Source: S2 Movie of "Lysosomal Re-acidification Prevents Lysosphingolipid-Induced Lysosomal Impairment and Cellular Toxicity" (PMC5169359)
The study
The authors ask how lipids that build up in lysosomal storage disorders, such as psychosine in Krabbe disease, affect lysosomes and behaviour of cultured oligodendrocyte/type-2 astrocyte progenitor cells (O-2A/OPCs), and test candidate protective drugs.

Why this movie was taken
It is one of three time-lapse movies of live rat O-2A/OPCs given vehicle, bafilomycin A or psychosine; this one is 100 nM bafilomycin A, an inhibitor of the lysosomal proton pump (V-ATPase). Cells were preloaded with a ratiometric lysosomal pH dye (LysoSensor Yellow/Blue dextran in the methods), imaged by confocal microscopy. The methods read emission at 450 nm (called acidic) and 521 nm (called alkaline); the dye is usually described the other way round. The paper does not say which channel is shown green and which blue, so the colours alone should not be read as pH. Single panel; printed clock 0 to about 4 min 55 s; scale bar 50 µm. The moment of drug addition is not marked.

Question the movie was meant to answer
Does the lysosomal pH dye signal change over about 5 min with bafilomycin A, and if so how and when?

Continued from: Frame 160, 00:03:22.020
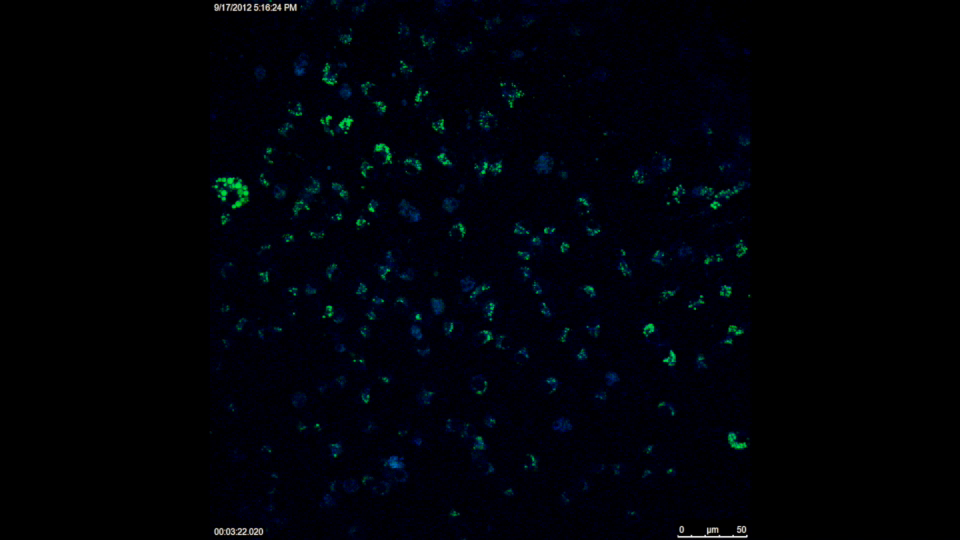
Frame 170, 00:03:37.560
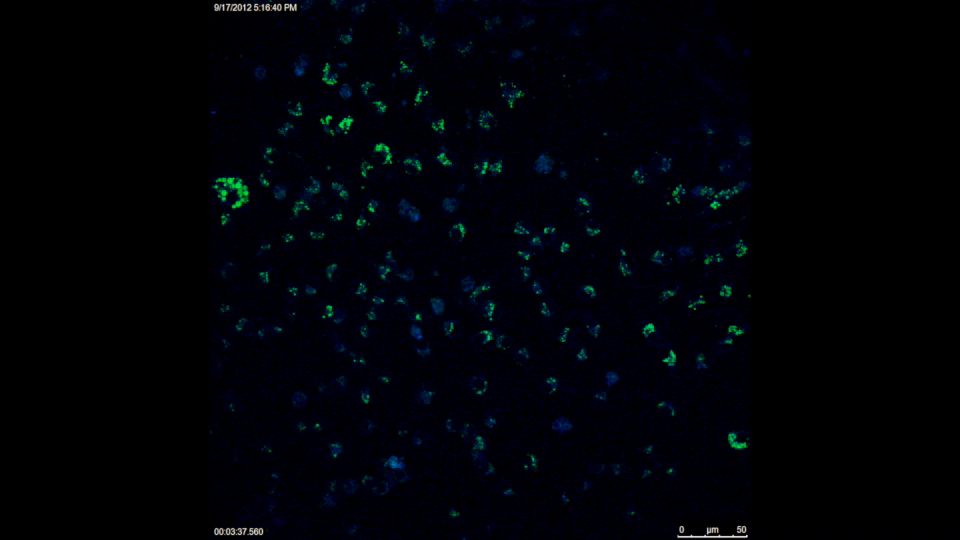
The lysosomes still show no population-wide bafilomycin response at 3 min 38 s. In this single new scan, nearly all perinuclear clusters, including the large-vesicle cell and the ring-shaped cell's arc, keep their place and dominant channel.

The changes are local and disagree in direction. An isolated pair of bright puncta has dimmed, and one cell with mixed haze and puncta below the centre of the culture has lost signal in both channels. Meanwhile, one diffusely filled cell now has a brighter spot of its stronger channel at one edge. Alkalinisation after V-ATPase block should push intact lysosomes the same way, so this scatter fits vesicles moving through the optical section, or noise, better than proton leak.

The diffusely filled cells otherwise hold nearly steady, so bleaching per scan is small and cannot by itself account for the dimmed pair.

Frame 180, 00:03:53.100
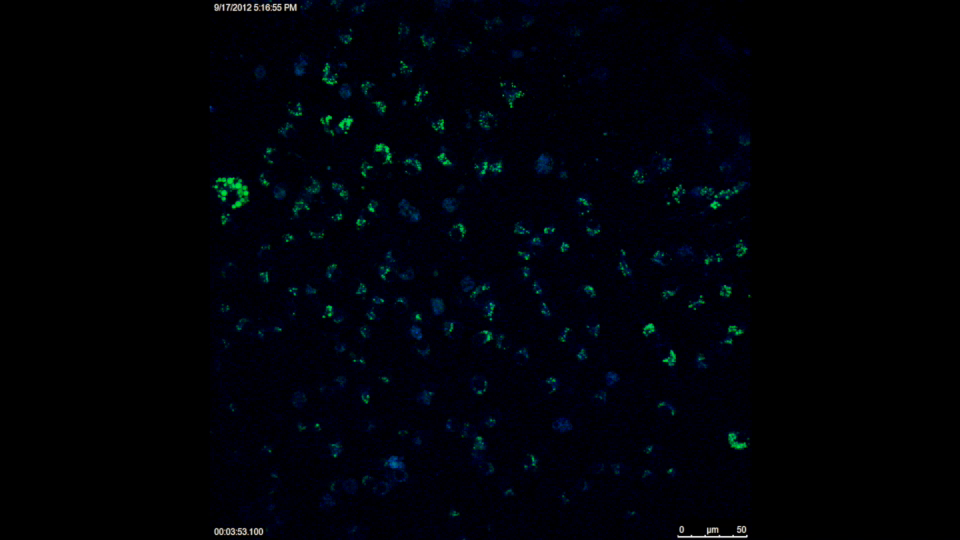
The lysosomes reach 3 min 53 s with no population-wide bafilomycin response. In this single new scan, the perinuclear clusters, including those in the large-vesicle cell, keep their places, their dye and their dominant channel.

The small changes again disagree in direction. In the ring-shaped cell, the weaker channel traces a slightly clearer rim opposite the arc of puncta, and the faint rim-stained cell beside the brightest diffuse cell is also a little clearer. Bleaching cannot restore signal, so a small focus shift or scan noise probably contributes. The missing puncta have not returned, and the rim may be dye or autofluorescence in the cytoplasm rather than lysosomal lumen.

A few diffusely filled cells look slightly more balanced between channels, while intact puncta do not follow. That drift therefore fits unequal bleaching better than proton leak after V-ATPase block, although a small lumenal pH change could still be hidden.

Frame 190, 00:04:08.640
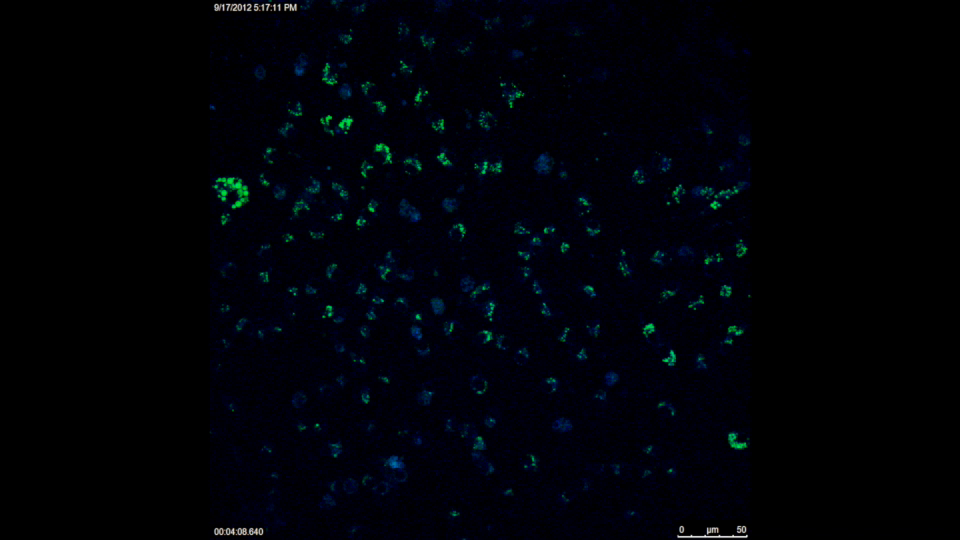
The lysosomes show no distinct bafilomycin response at 4 min 9 s. In this single new scan neither channel changes measurably across the punctate clusters, and the bright ones, including the large-vesicle cell, keep their place and dominant channel.

A handful of dim punctate cells below the centre of the culture do look different: some lose dominant-channel signal while the other channel holds, and another gains in the other channel, so these cells appear hazier and closer to balanced. About as many clusters elsewhere move the opposite way, however, and the cells of that region as a group do not shift. An early pH change after V-ATPase block is therefore possible in one or two cells but is not distinguishable from puncta slipping out of focus and leaving mainly haze. The ring-shaped cell favours focus or vesicle movement, as its arc is thinner and rearranged while its faint rim remains.

Early alkalinisation would need this shift to persist and spread to moderately bright lysosomes.

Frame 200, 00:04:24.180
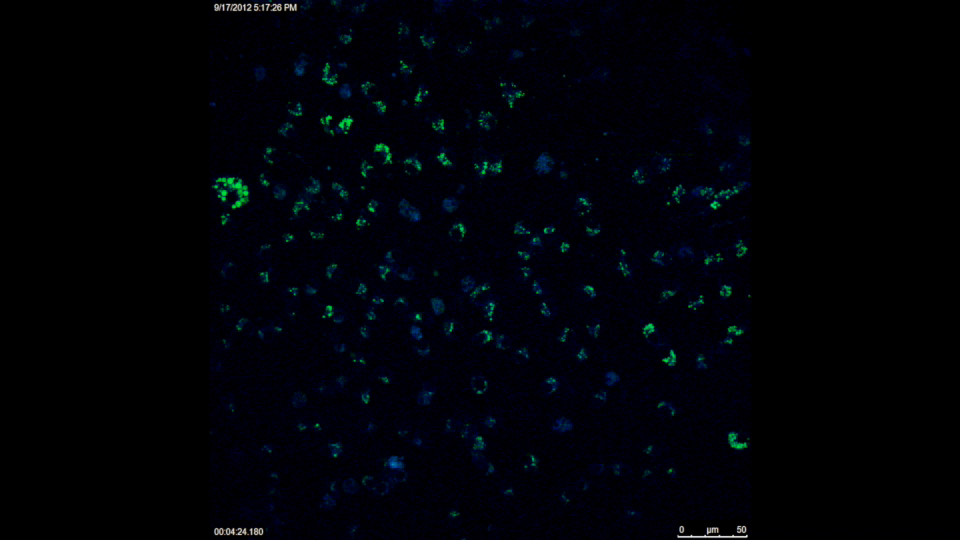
The lysosomes have not followed through on the possible early pH shift. In this single new scan most of the punctate cells below the centre of the culture move slightly back toward the dominant channel, though one of the hazy ones does not, while the bright clusters, including the large-vesicle cell, are nearly unchanged. Sustained alkalinisation after V-ATPase block should have persisted or spread, so the last scan's change was more likely focus, vesicle movement or noise.

The ring-shaped cell is consistent with this: its puncta brighten slightly over part of the ring as its faint rim weakens. Lysosomes shifting within the optical section would do this within one scan interval; rupture and dye loss would not easily reverse, so the earlier dimming was probably movement or focus. The gain is small, and the side opposite the arc remains mostly bare.

The brightest diffuse cell holds steady and the other diffuse cells show no resolved change, so the background fading has nearly stopped in this interval. A small proton leak remains possible.

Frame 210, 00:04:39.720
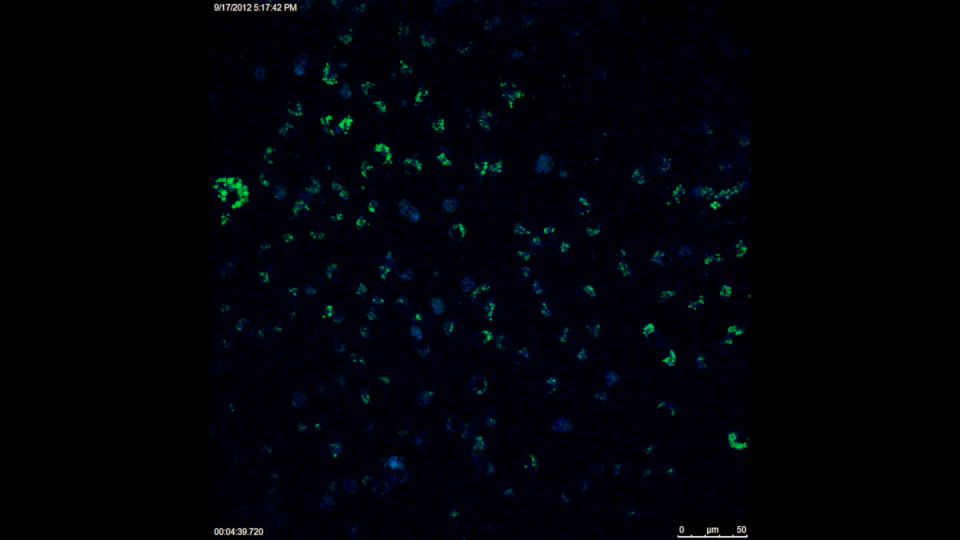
The lysosomes lose signal again at 4 min 40 s. In this single new scan the dominant channel falls by about 3% across the population, with nearly three in four clusters dimmer, bright ones included, while the weaker channel is level on average. The ratio therefore slips slightly toward balance, although the puncta keep their places and the same channel still dominates.

On direction alone this could be early alkalinisation after V-ATPase block. But it is one small step, and several diffusely filled cells look slightly brighter in the weaker channel at the same time, which bleaching cannot explain, so a slight focus change that favours the haze over the sharp puncta explains it at least as well.

The ring-shaped cell fits that reading: puncta on its lower bare side are faint again, while the weaker-channel rim there is clearer. Puncta and rim have now traded places in both directions, as small shifts in focus or vesicle position would make them do. A slow proton leak remains possible beneath this variation.

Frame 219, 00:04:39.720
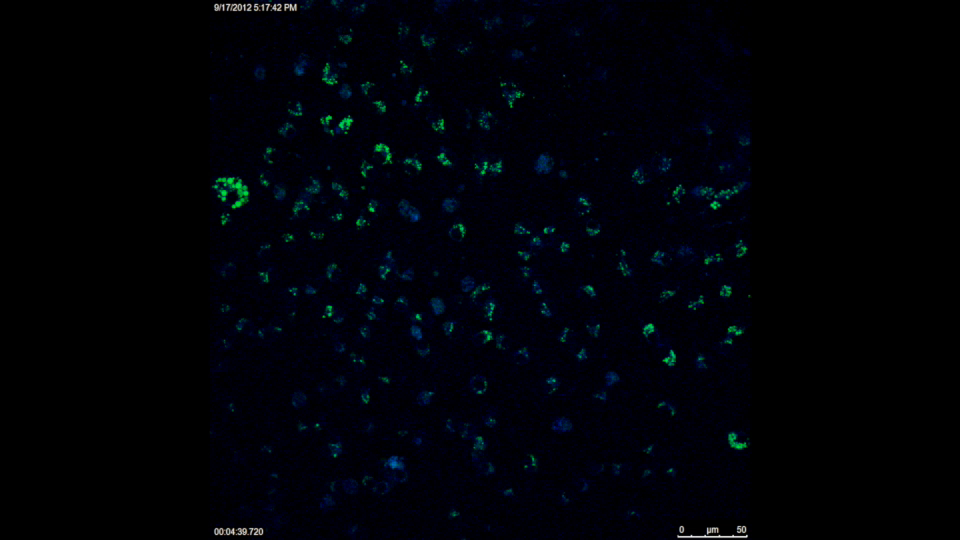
No biological time passes here: the clock stays at 4 min 39.7 s, and the cells keep the same perinuclear puncta, the same dominant channel and the same one-sided arc in the ring-shaped cell. This is the same scan held on screen, so the lysosomes give no new evidence for or against proton leak after V-ATPase block.

The repeat does help to judge the faint signals. Individual clusters differ by about 2% between the two views and the population by just under 1%, although the cells cannot have changed, so video compression alone produces differences of that size. Dimming or brightening of 1-2% in single cells from one scan to the next should therefore carry little weight. The loss of about half the dominant-channel signal since clock zero is far larger and is shared by nearly all clusters, bright ones included, so it is not a compression effect. What the repeat cannot tell us is how much of that loss is bleaching or focus and how much, if any, reports lumenal pH.

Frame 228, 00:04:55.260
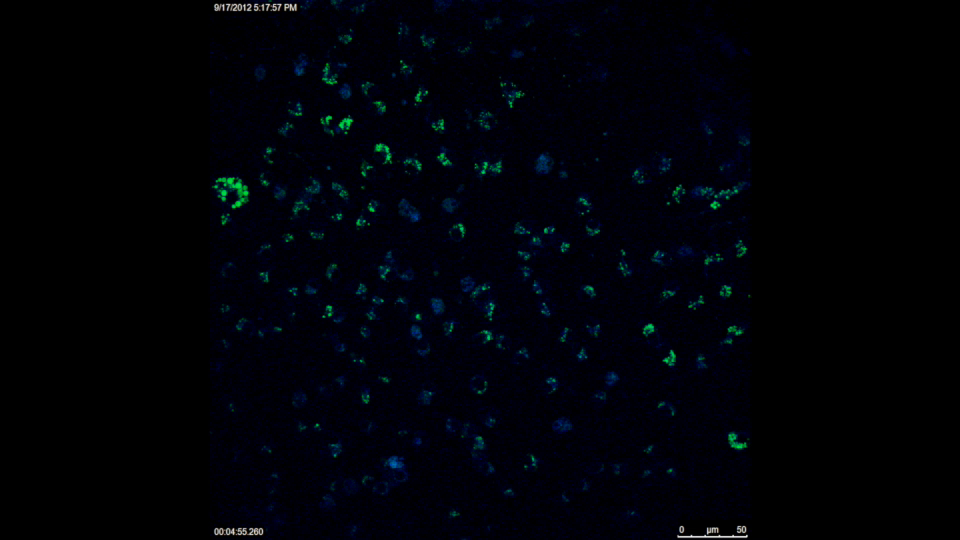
The lysosomes end the record at 4 min 55 s after one more small loss in both channels, of about 2%. The large-vesicle cell and other bright clusters keep their place and dominant channel. One dim crescent in the lower part of the culture looks closer to balanced between channels, but the population's ratio does not move in this scan.

Across twenty scans, the dextran has stayed mostly in perinuclear puncta, arguing against widespread lysosomal rupture. Their signal has nonetheless fallen steeply, fastest at first: by about 48% in the dominant channel and 37% in the weaker one, in bright and dim clusters alike. Vehicle-treated cells lost about 24% and under 15%. The ratio drifted by about 18% toward balance in both cultures, so the drug-treated cells differ in how much dye signal they lost, not clearly in ratio. Alkalinisation that dims this dye is one possible reason; greater bleaching or focus drift is another, since diffuse cells also faded more than in vehicle. The V-ATPase could have been blocked before clock zero, and deciding needs a calibrated ratio per lysosome and a known addition time.

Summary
These O-2A/OPC progenitors hold dextran dye mainly in perinuclear puncta, probably lysosomes. The V-ATPase normally keeps the lumen acidic against a proton leak; blocking it with bafilomycin A should let the pH rise at a rate set by leak and buffering.

From 0 to 4 min 55 s the clusters keep their places and the same channel dominates, with no widespread dispersal or dye release. The main change is loss of signal in both channels, in nearly every cluster. The dominant channel falls about 9% in the first 15 seconds, 29% by 1 min 18 s and 48% by the end; the weaker one falls 24% and then 37%. Bright puncta lose less than dim ones but still about 40%. The loss slows steadily and nearly pauses between 3 min 22 s and 4 min 24 s. Diffusely filled cells fade too. Puncta in the ring-shaped cell dim at 2 min 20 s and partly recover, probably by movement or focus. A possible rebalancing of a few dim cells at 4 min 9 s was not shared by the population.

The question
The movie answers this partly. The dye signal does change: both channels fall, most steeply in the first minute or so, and the dominant one falls further, so the ratio drifts about 18% toward balance without reversing. In the vehicle movie the dominant channel falls about 24% and the weaker one less than 15%, with a similar ratio drift. The bafilomycin culture therefore loses about twice as much signal, but its ratio does not clearly differ from vehicle. The extra loss could reflect alkalinisation that dims the dye, yet diffuse cells also fade more than in vehicle, and there is only one movie of each, so bleaching, focus or culture differences could account for it. The psychosine culture fades still more. Channel identity and drug timing are unknown, and in macrophages the dextran form of this dye was reported insensitive above about pH 5 (PMC12570321), so neither a pH change nor a working V-ATPase can be concluded from this record.

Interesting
1. The bafilomycin culture loses more signal than vehicle in both channels, with nearly the same ratio drift. This could be pH-dependent dimming or stronger bleaching; high confidence in the difference between movies, low in its cause. Replicate fields with matched illumination, a marked addition time and an ionophore pH calibration would separate them.

2. Diffusely filled cells persist from the first frame, with a different channel balance from punctate cells. They may be damaged cells with dye outside lysosomes; moderate confidence that they are a distinct state, low about cause. A viability dye, galectin-3 for ruptured lysosomes and undyed controls for autofluorescence would separate the options.

3. Dye load varies greatly between neighbours, and the large-vesicle cell stands out. This could reflect differences in endocytosis, lysosome number or cell type, perhaps a contaminating phagocyte; high confidence in the variation, low in its cause. Its vesicles come to look more separate as the haze between them fades, but their bright area shrinks by about a fifth, so swelling is not supported. Dextran pulse-chase followed by A2B5, Iba1 and LAMP1 staining would test the cell's identity.

